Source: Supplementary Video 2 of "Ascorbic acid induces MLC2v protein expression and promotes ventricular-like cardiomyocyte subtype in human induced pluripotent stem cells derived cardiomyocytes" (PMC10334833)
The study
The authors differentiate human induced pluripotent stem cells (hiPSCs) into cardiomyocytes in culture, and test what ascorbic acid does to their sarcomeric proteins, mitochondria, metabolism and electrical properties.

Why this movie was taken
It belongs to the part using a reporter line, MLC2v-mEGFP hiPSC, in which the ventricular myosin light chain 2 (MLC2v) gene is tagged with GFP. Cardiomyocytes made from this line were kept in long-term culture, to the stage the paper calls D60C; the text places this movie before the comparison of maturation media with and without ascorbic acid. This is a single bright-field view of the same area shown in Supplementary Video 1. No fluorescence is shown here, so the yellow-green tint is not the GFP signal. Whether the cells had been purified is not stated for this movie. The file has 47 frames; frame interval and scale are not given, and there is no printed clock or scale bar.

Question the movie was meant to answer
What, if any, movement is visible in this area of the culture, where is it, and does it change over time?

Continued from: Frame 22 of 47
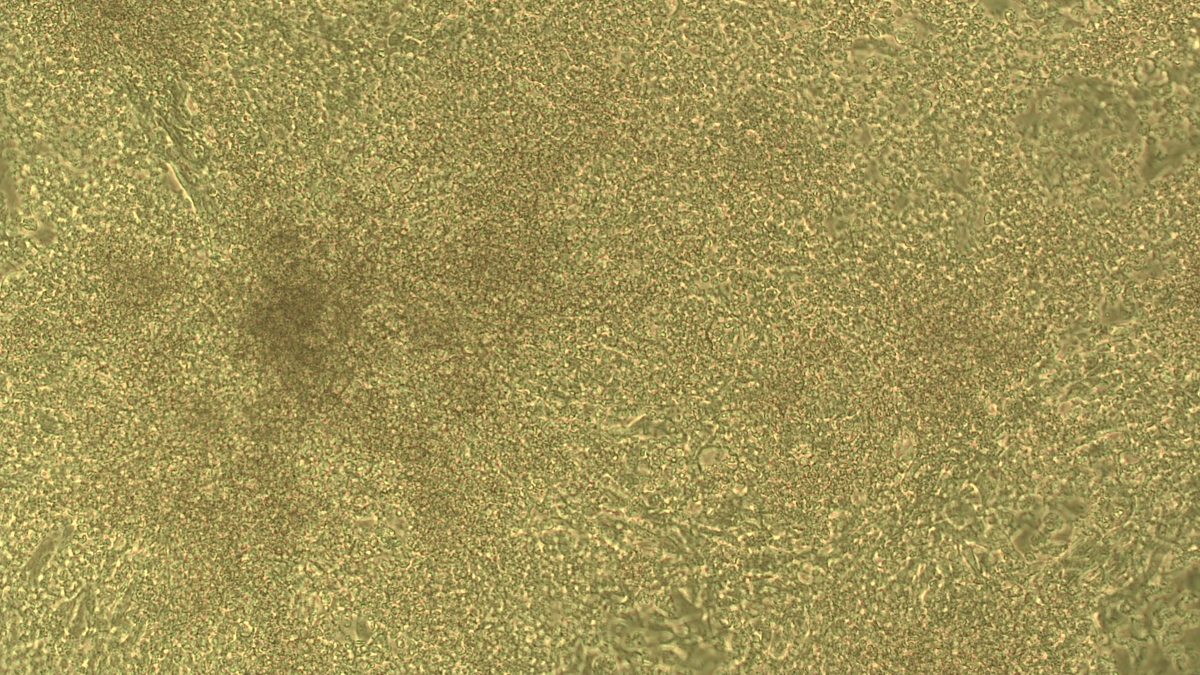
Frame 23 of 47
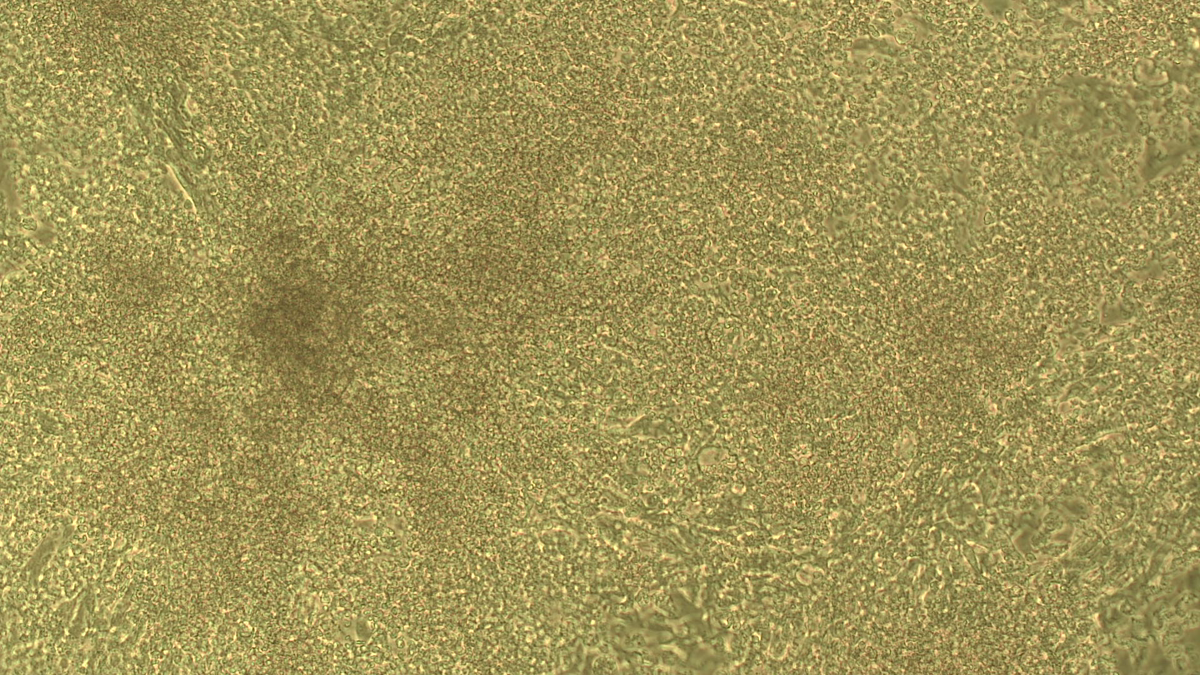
The tissue is well into relaxation in frame 23. Average displacement has fallen to about a quarter of its peak, and the far-margin landmarks have recoiled most of the way outward. The cells beyond the outer end of the slim elongated cell are again the last to let go, keeping almost half of their displacement, and their grain is softened because they are still moving during the exposure.

That same patch was late in the first beat as well, so its slow release is probably a property of the place. It is also among the strongest centres of shortening, so more tension may remain to be discharged there; slower calcium removal or firmer attachment would act in the same direction. The sheet beside the mound, which led the beat, is almost at rest. Relaxation thus roughly follows the order of contraction, with the leading region first to finish.

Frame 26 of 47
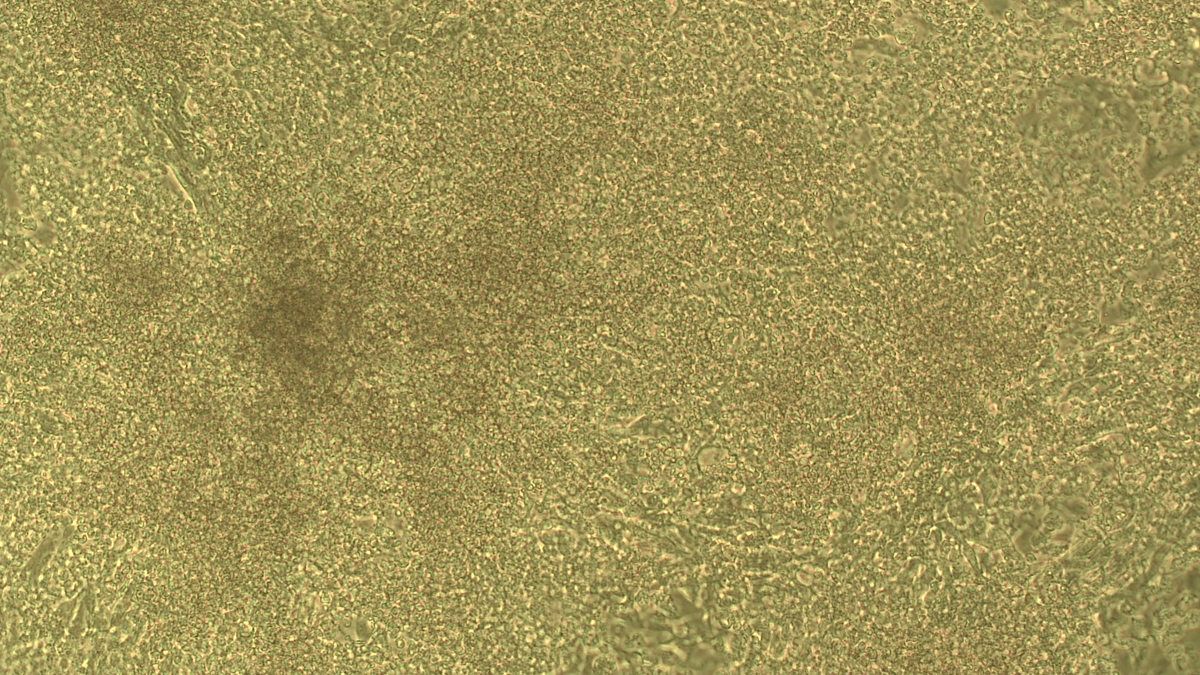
The cardiomyocytes complete their relaxation by frame 24 and rest through frame 26. The last displacement, beyond the slim elongated cell, has all but disappeared by frame 24, and the mound and the far-margin landmarks are back in their resting positions. Calcium is presumably low throughout the sheet.

Three complete cycles of inward pull and recoil have now begun at frames 4, 12 and 21, and each has left the tissue where it started. Long-term hiPSC-derived cardiomyocytes generally remain prone to fire spontaneously because they carry little inward-rectifier potassium current, which would otherwise hold the resting voltage down (PMC4315032 describes its near absence in such cells). Bright-field cannot test that here, but self-driven beating of a sheet of this kind fits it.

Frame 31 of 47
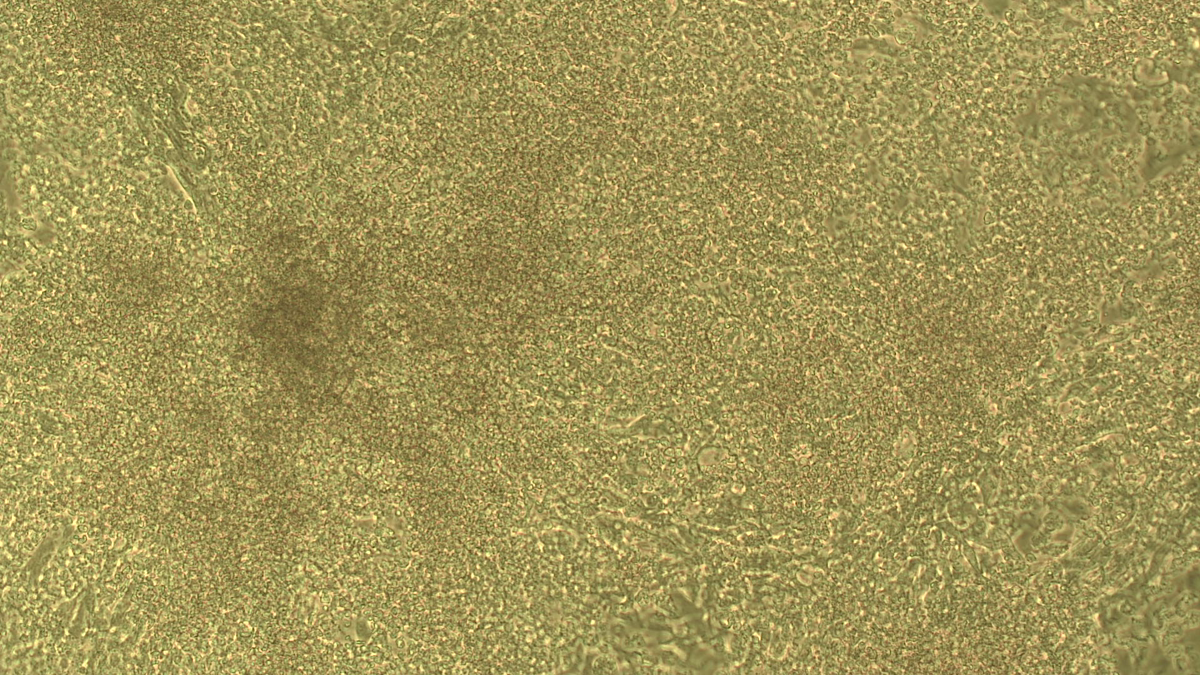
The cardiomyocyte sheet remains at rest from frame 26 through frame 31. The sheet beside the mound, the mound and the far-margin landmarks all keep their resting positions to within the flicker of the recording, so neither active shortening nor passive dragging occurs.

This rest is longer than the earlier ones. The first three beats began eight and nine frames apart, which would have placed the next near frames 29 to 30, and it has not come. Either the pacemaking cells are reaching threshold more slowly this time, or an impulse arose and failed to spread, or the frames are unevenly spaced in time; movement alone cannot choose among these. Some beat-to-beat variability is normal in cultures of spontaneously active hiPSC-derived cardiomyocytes (PMC6773847), so one long interval is not evidence of disease or of failing activity.

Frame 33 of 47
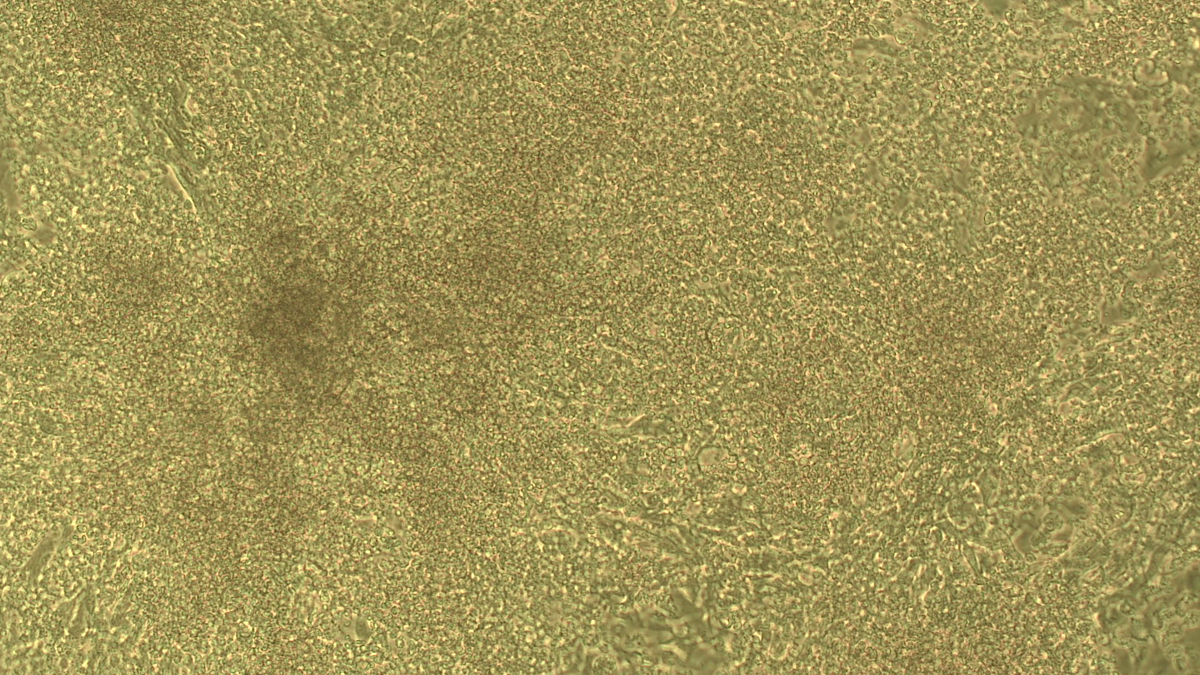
The fourth contraction starts in frame 33, after rest through frame 32. The sheet beside and below the mound leads again, sliding away from the mound with softened, faintly streaked grain, and about half of the field has begun to move. The far-margin landmarks have covered somewhat less than half of their usual excursion, so that side joins within the same frame and is not left out.

This onset is twelve frames after the third, against eight and nine before, so the rhythm is variable if the frames are evenly spaced. The order of recruitment has not changed with the longer rest, which favours a fixed arrangement of the tissue, such as a constant site of first excitation or a constantly less restrained sheet, over a pacemaker that wanders from beat to beat. Coupled cardiomyocytes are presumably shortening on a fresh calcium transient, with some neighbours stretched passively.

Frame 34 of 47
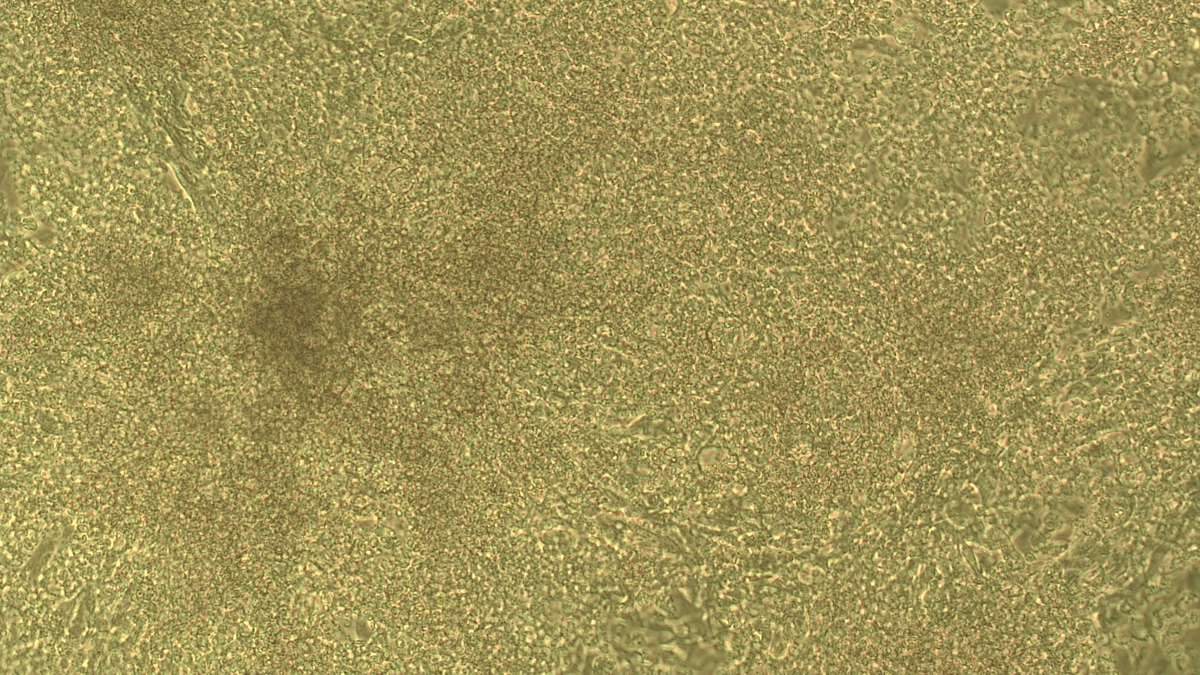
The fourth contraction is at or near its peak in frame 34. Nearly four fifths of the field is displaced, with tissue converging on the same centres as before: the mound, whose core darkens and draws in, the cells beyond the slim elongated cell, and the far-margin patch, where the pale rounded cell, the thin curved process and the flat islands are pulled together. The sheet that led the beat has lost most of its outward shift.

The extent of shortening is close to that of the third beat although the rest before it was longer. In heart muscle generally, a longer pause can load the sarcoplasmic reticulum more and strengthen the next beat; no clear strengthening appears here, but with so few frames per beat the true maximum may fall between exposures. The grain is fairly crisp because the cells are held near the turning point, where active force and the pull of stretched neighbours balance.

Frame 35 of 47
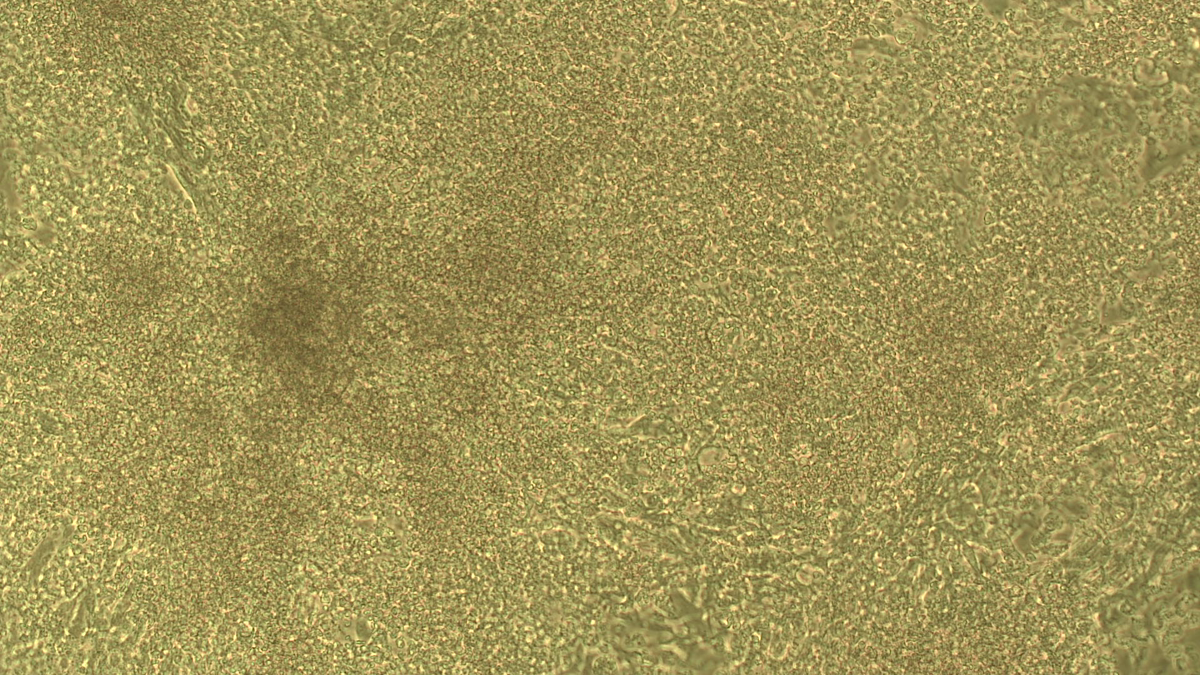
The tissue is relaxing in frame 35. About two fifths of the peak displacement remains on average. The far-margin landmarks have recoiled more than halfway outward and the mound is partly released, though its core is still darker than at rest. The cells beyond the slim elongated cell again lag, keeping more than half of their displacement, and their grain is softened by motion during the exposure.

A partial, ordered recoil is what falling cytosolic calcium should give: cross-bridges detach progressively and the stretched neighbours and substrate pull the tissue back. It also shows that the far margin moved inward and is now moving out, so it shares the beat instead of standing apart from it. Whether its own cells shorten, or some of them are carried by stronger neighbours, cannot be settled from displacement alone, but the local shrinkage there at the peak argues that at least some contract themselves.

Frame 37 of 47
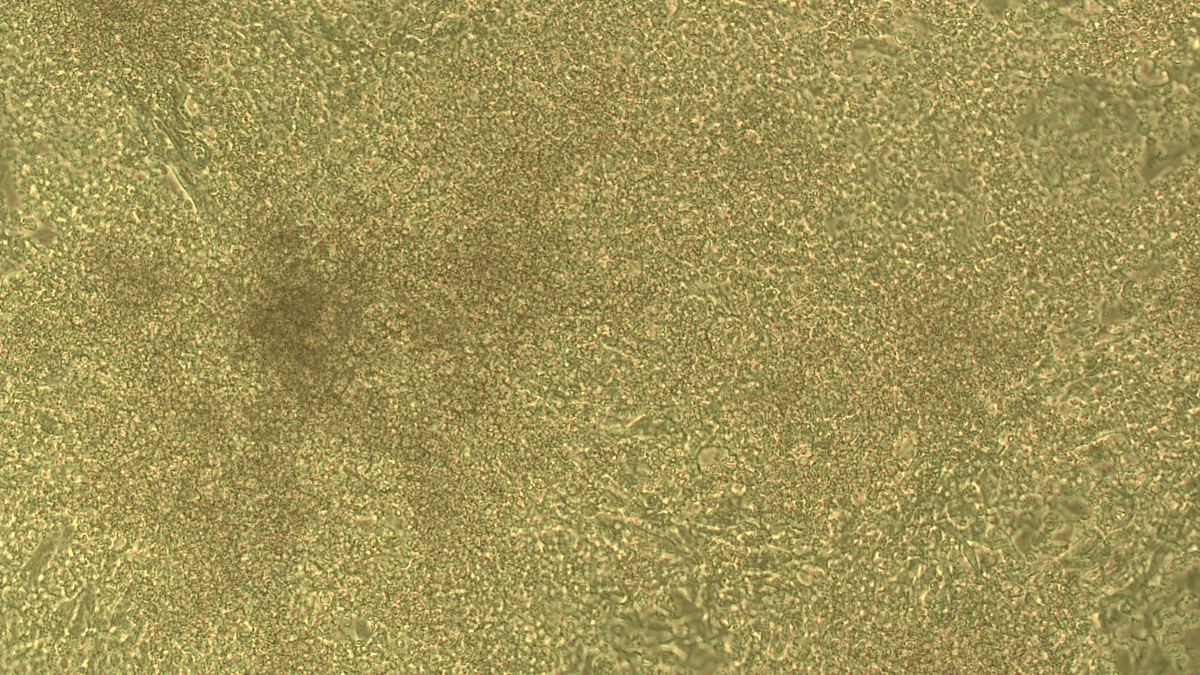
The cardiomyocytes have returned to rest by frame 36 and stay there in frame 37. Only a trace of displacement is left in frame 36, and again it is greatest in the cells beyond the slim elongated cell; by frame 37 the mound and the far-margin landmarks are all at their resting positions and the mound's core has its resting shade.

From onset to full recoil the fourth beat occupied frames 33 to 36, similar to the first and third. Cytosolic calcium is presumably low again, and pacemaking cells are drifting toward threshold. The earlier onsets were eight, nine and twelve frames apart, so the next is expected somewhere between about frames 41 and 45.

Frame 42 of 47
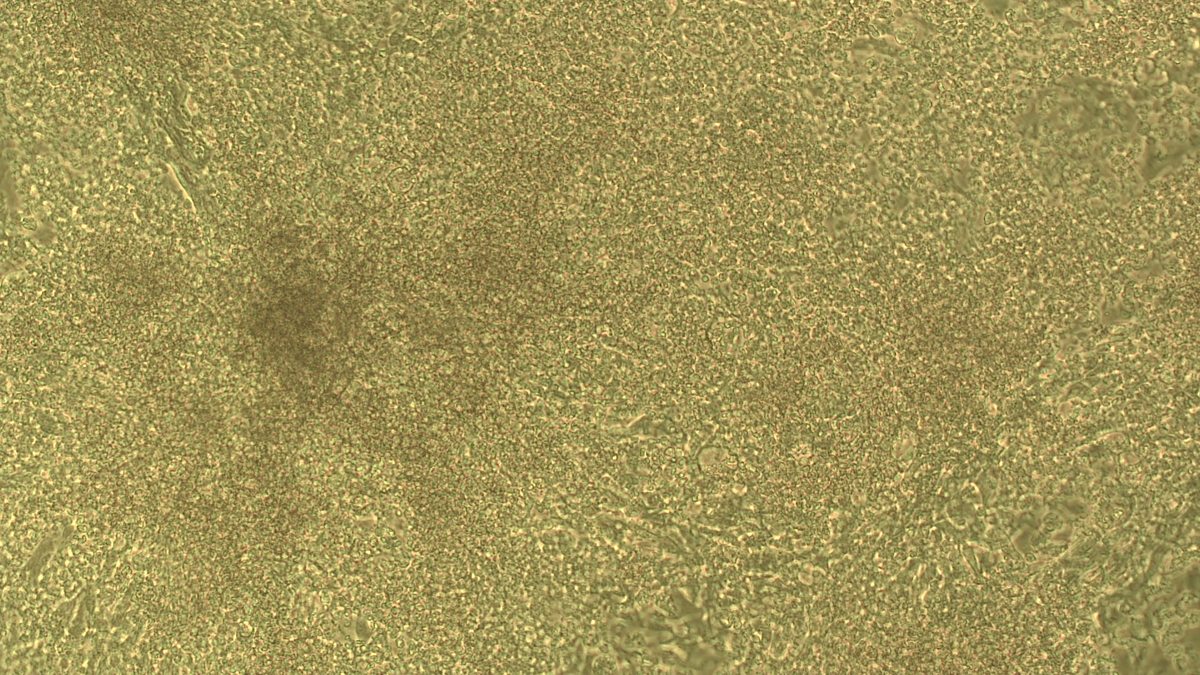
The fifth contraction begins within this interval. The tissue rests through frame 40. In frame 41 the sheet beside and below the mound starts to slide, slightly and with faintly softened grain, while the mound and the far margin are still at rest. By frame 42 more than two thirds of the field is displaced: the far-margin landmarks are drawn together, the cells beyond the slim elongated cell are pulled strongly, and the mound is only beginning to draw in.

Frame 41 is a useful glimpse of how the beat starts, because only the leading sheet has moved. That makes a beginning there, followed within a frame by the rest of the tissue, more likely than one simultaneous start, though the mound's greater thickness and load could also delay its visible shortening. The onset falls eight frames after the one at frame 33, back to the shorter spacing, so the longer wait before the fourth beat was not a steady slowing.

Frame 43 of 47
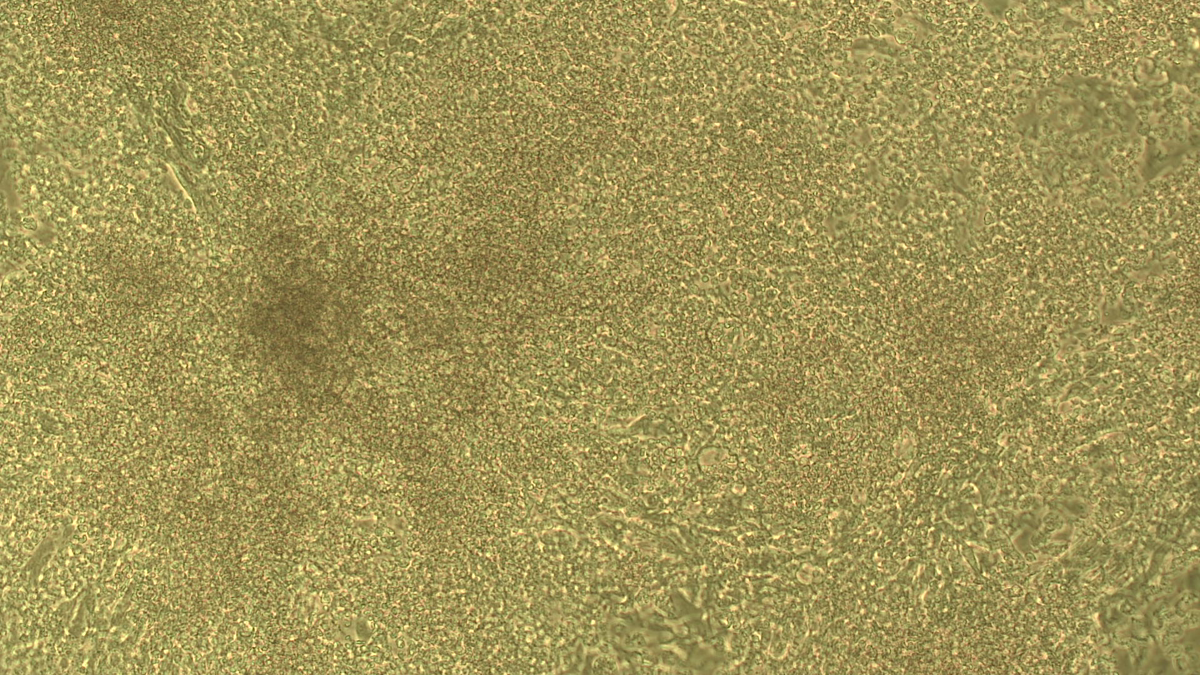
The fifth contraction is near its peak in frame 43. The mound's core is darker and more compact, its tissue is drawn inward, and the cells beyond the slim elongated cell reach their greatest pull. In the far margin the thin curved process is fully displaced, while the pale rounded cell and the outermost flat cells have already begun to recoil. The leading sheet has reversed and is being drawn back toward the mound.

The beat is thus turning over at slightly different times across the culture: parts that shortened early are letting go while the mound and the strongest centre are still held. Coupled cells on a rigid surface commonly show such out-of-step motion, even with like action potentials, because weaker or earlier cells are restretched by stronger ones (PMC9299844). The piling up at the mound recurs in each of the five beats, so it is a regular part of the contraction and not a chance change in shading.

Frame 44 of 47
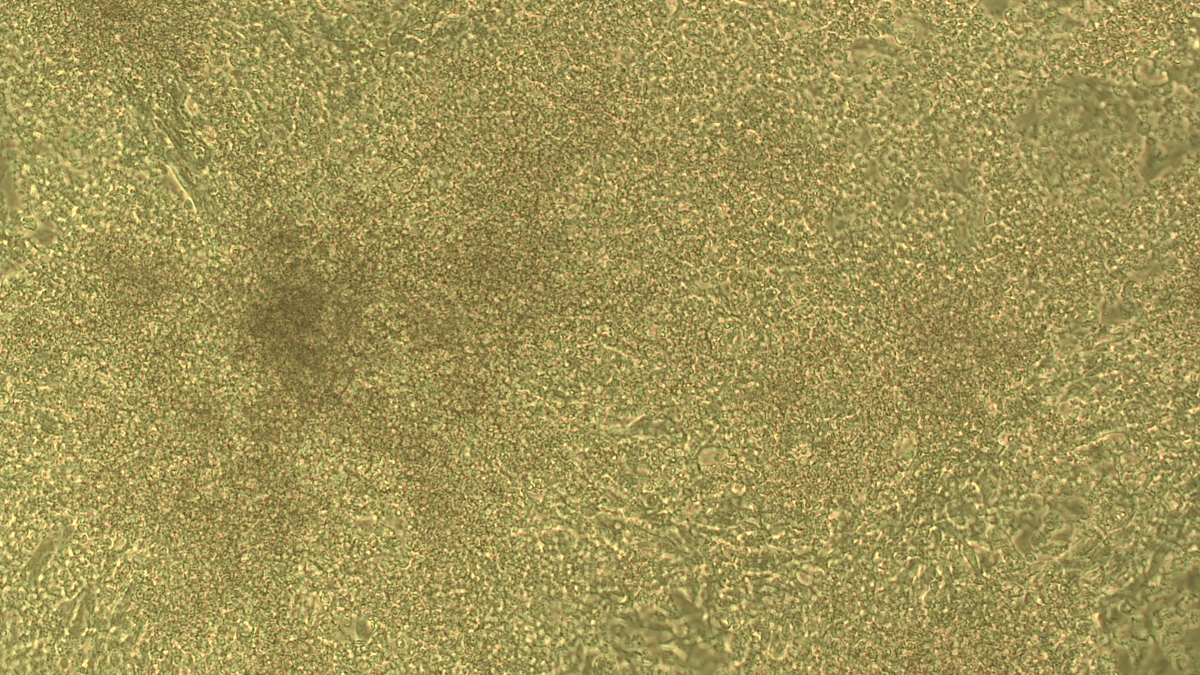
The tissue has almost finished relaxing in frame 44. The mound's core pales as the piled-up cells spread again, the far-margin landmarks are back near their resting places, and only the cells beyond the slim elongated cell keep a small remainder, as they have late in earlier beats.

The release between frames 43 and 44 is seen across the whole moving area, so this is a true recoil and not a local flicker in shade. As calcium is returned to the sarcoplasmic reticulum and removed from the cells, cross-bridges let go and stretched neighbours restore the resting shape. The beat has lasted from frame 41 to frame 44, about as long as the third and fourth.

